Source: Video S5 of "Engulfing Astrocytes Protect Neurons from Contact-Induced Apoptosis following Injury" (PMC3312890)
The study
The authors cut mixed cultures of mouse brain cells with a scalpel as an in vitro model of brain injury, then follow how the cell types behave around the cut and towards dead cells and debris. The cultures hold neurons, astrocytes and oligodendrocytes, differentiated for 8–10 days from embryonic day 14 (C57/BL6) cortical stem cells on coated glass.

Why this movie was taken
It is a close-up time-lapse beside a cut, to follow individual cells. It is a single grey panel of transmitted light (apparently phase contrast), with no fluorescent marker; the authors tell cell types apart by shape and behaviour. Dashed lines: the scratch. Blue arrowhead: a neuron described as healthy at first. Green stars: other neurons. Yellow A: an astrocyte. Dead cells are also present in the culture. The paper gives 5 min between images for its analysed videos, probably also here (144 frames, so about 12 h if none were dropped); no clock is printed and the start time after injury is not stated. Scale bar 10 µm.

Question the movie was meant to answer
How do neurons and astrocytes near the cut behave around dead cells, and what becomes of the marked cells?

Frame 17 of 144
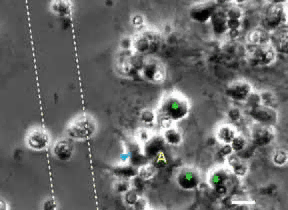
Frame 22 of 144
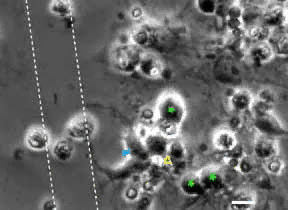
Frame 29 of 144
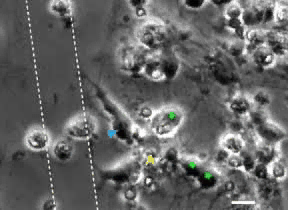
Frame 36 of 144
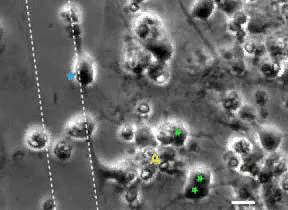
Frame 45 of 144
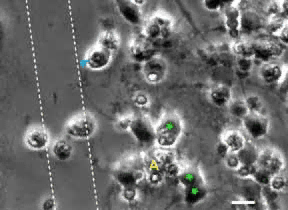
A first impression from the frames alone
A starred neuron pales twice during about 3 h joined to a granular body, then darkens, detaches and migrates normally. Seen: the granular body lies under the starred soma within one halo from about frame 17-22. The starred outline turns pale and granular at 25-29, shows a dark crescent at 33-41, pales again at 45, stretches off the body at 50-58 and lets go by 60. It then stays dark and grows processes through at least 81. At 5 min per image the contact lasts about 3 h, so survival is not limited to brief contacts, as the summary implies. The arrowhead neuron also pales and darkens but never leaves its granular partner for long. Inference: escape from the contact, rather than contact itself, may separate recovery from death, and paling may be a stage that can be reversed. Caveats: the paling could be flattening or overlap, and identity is uncertain at 22-29.

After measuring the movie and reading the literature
The 'recovering' neuron is probably two different neurons
A marked neuron seems to fade and then recover while stuck to a dead-looking body, but frame by frame the dark neuron walks away and its marker stays behind on the body, where a second neuron later comes into view, so this one case does not show a dying neuron recovering.

No label in this movie marks identity or death, so what follows rests on tracking one event, with gaps.

The first reader saw a starred neuron on a granular body lose its dark phase look twice, regain it and migrate away, and proposed that escape from a corpse may rescue a neuron.

The brightness sequence is real. The star's spot is pale in 22 of 84 frames, against 4 of 154 readings at the other stars. But in the one event examined it is probably not one cell. The dark starred soma is on the body at frame 23, a soma length higher at 24, and climbs towards the upper corpse cluster through frame 30, while the star stays on pale material. Four of four thresholds give the same path, and no other soma was in that gap at frame 23. At frames 27-28 a second dark patch lies beside the body while the first soma is above. A crescent follows from frame 33, stretches upward and lets go at 59-60.

Against this, the second patch is undetected at frames 24-26 and 29-32, the frame 23-24 step is the largest on the reliable path, and the soma looks small at frame 24. The second cell's arrival was never seen, and a division cannot be strictly excluded. I put the swap at about 85%.

The dip at frames 44-47 comes as the cell slides off the body without rounding or blebs. The star pales again at frames 83-84 as the neuron squeezes past other bodies and is dark by 87. Overlap or flattening is therefore likely, but inferred. The arrowhead neuron rounds and shows vesicles instead.

Printed times in Figures 4A and 5, matched by eye, give about 10 min per frame, so visible contact lasted about 4-5 h. The paper already reports 17 of 17 neurons surviving over astrocyte-gathered corpses and 5 of 26 surviving free ones. Figure 5 shows this cell after detachment only; Figures 1 and 3 do not show it.

In Video S4 one neuron pales after corpse contact and looks dark again at frames 135-141, but stays round without processes; the authors score it dead. Darkening alone thus does not mean recovery. The anastasis review I opened concerns reporter-proven recovery after washed-out inducers, which this movie cannot show.

Whether detachment affects survival is untested. What is left is practical: the star in Video S5 probably changes cells at frames 23-24, and the frame interval appears to be 10 min.

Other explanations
1. One neuron pales and recovers (about 6%). For: the star is continuous, and the second patch is undetected at f29-32. Against: the dark soma is followed away at f23-30.
2. A different cell dips down from the upper cluster and returns while the starred cell pales in place (about 5%). For: the small spot at f22 and the 49 px area at f24. Against: no spot at f23, and the starred soma disappears exactly when the upper one appears.
3. Division of a rounded progenitor at f23-24 (about 4%). For: one round cell before, two dark objects after, small area at f24. Against: no plate or furrow seen; the leaver reaches 132-153 px against 89-97 px at f22-23 and 114-162 px at f11-14. Not excluded without a DNA label.
4. Reversible dying of the second cell at f44-47 (about 3%). For: the contrast loss is real. Against: no blebs, and it is elongating; the arrowhead neuron rounds with vesicles at f42-46. No caspase or membrane dye, so not tested.

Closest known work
PMC3312890 (source, opened): same movie, prolonged neuron-corpse contact with survival is reported; nothing on paling or recovery. PMC6170572 (anastasis review, opened): cells such as HeLa recover after a washed-out death inducer, shown with DIC and mitochondrial, cytochrome c and caspase reporters; the passages read do not describe neurons recovering from corpse contact. Here there is no death marker and probably two cells, so that result is not repeated. PMC5310529 and PMC4355673: search openings only, not opened. Left as new: only the probable label change in Video S5 and its roughly 10 min interval; neither is biology.

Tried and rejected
Threshold dependence: departure path agrees at 0.45, 0.55, 0.65, 0.72. Splice at f23-24: mean frame difference 18.0, inside the usual range. Overlay hiding the soma: coloured pixels filled from neighbours; raw frames agree. Positive control for pale/dark: other stars pale in 4 of 154 readings. Second-cell continuity: tested, failed at f24-26, f29-32 and f45-46. Leaver track beyond f32: rejected, it merges with cluster and jumps at f41 and f43. My first reading of S4, that the neuron stays pale after release, was wrong: it looks dark again from f135. Figure matching could not be computed (figures not in the sandbox).

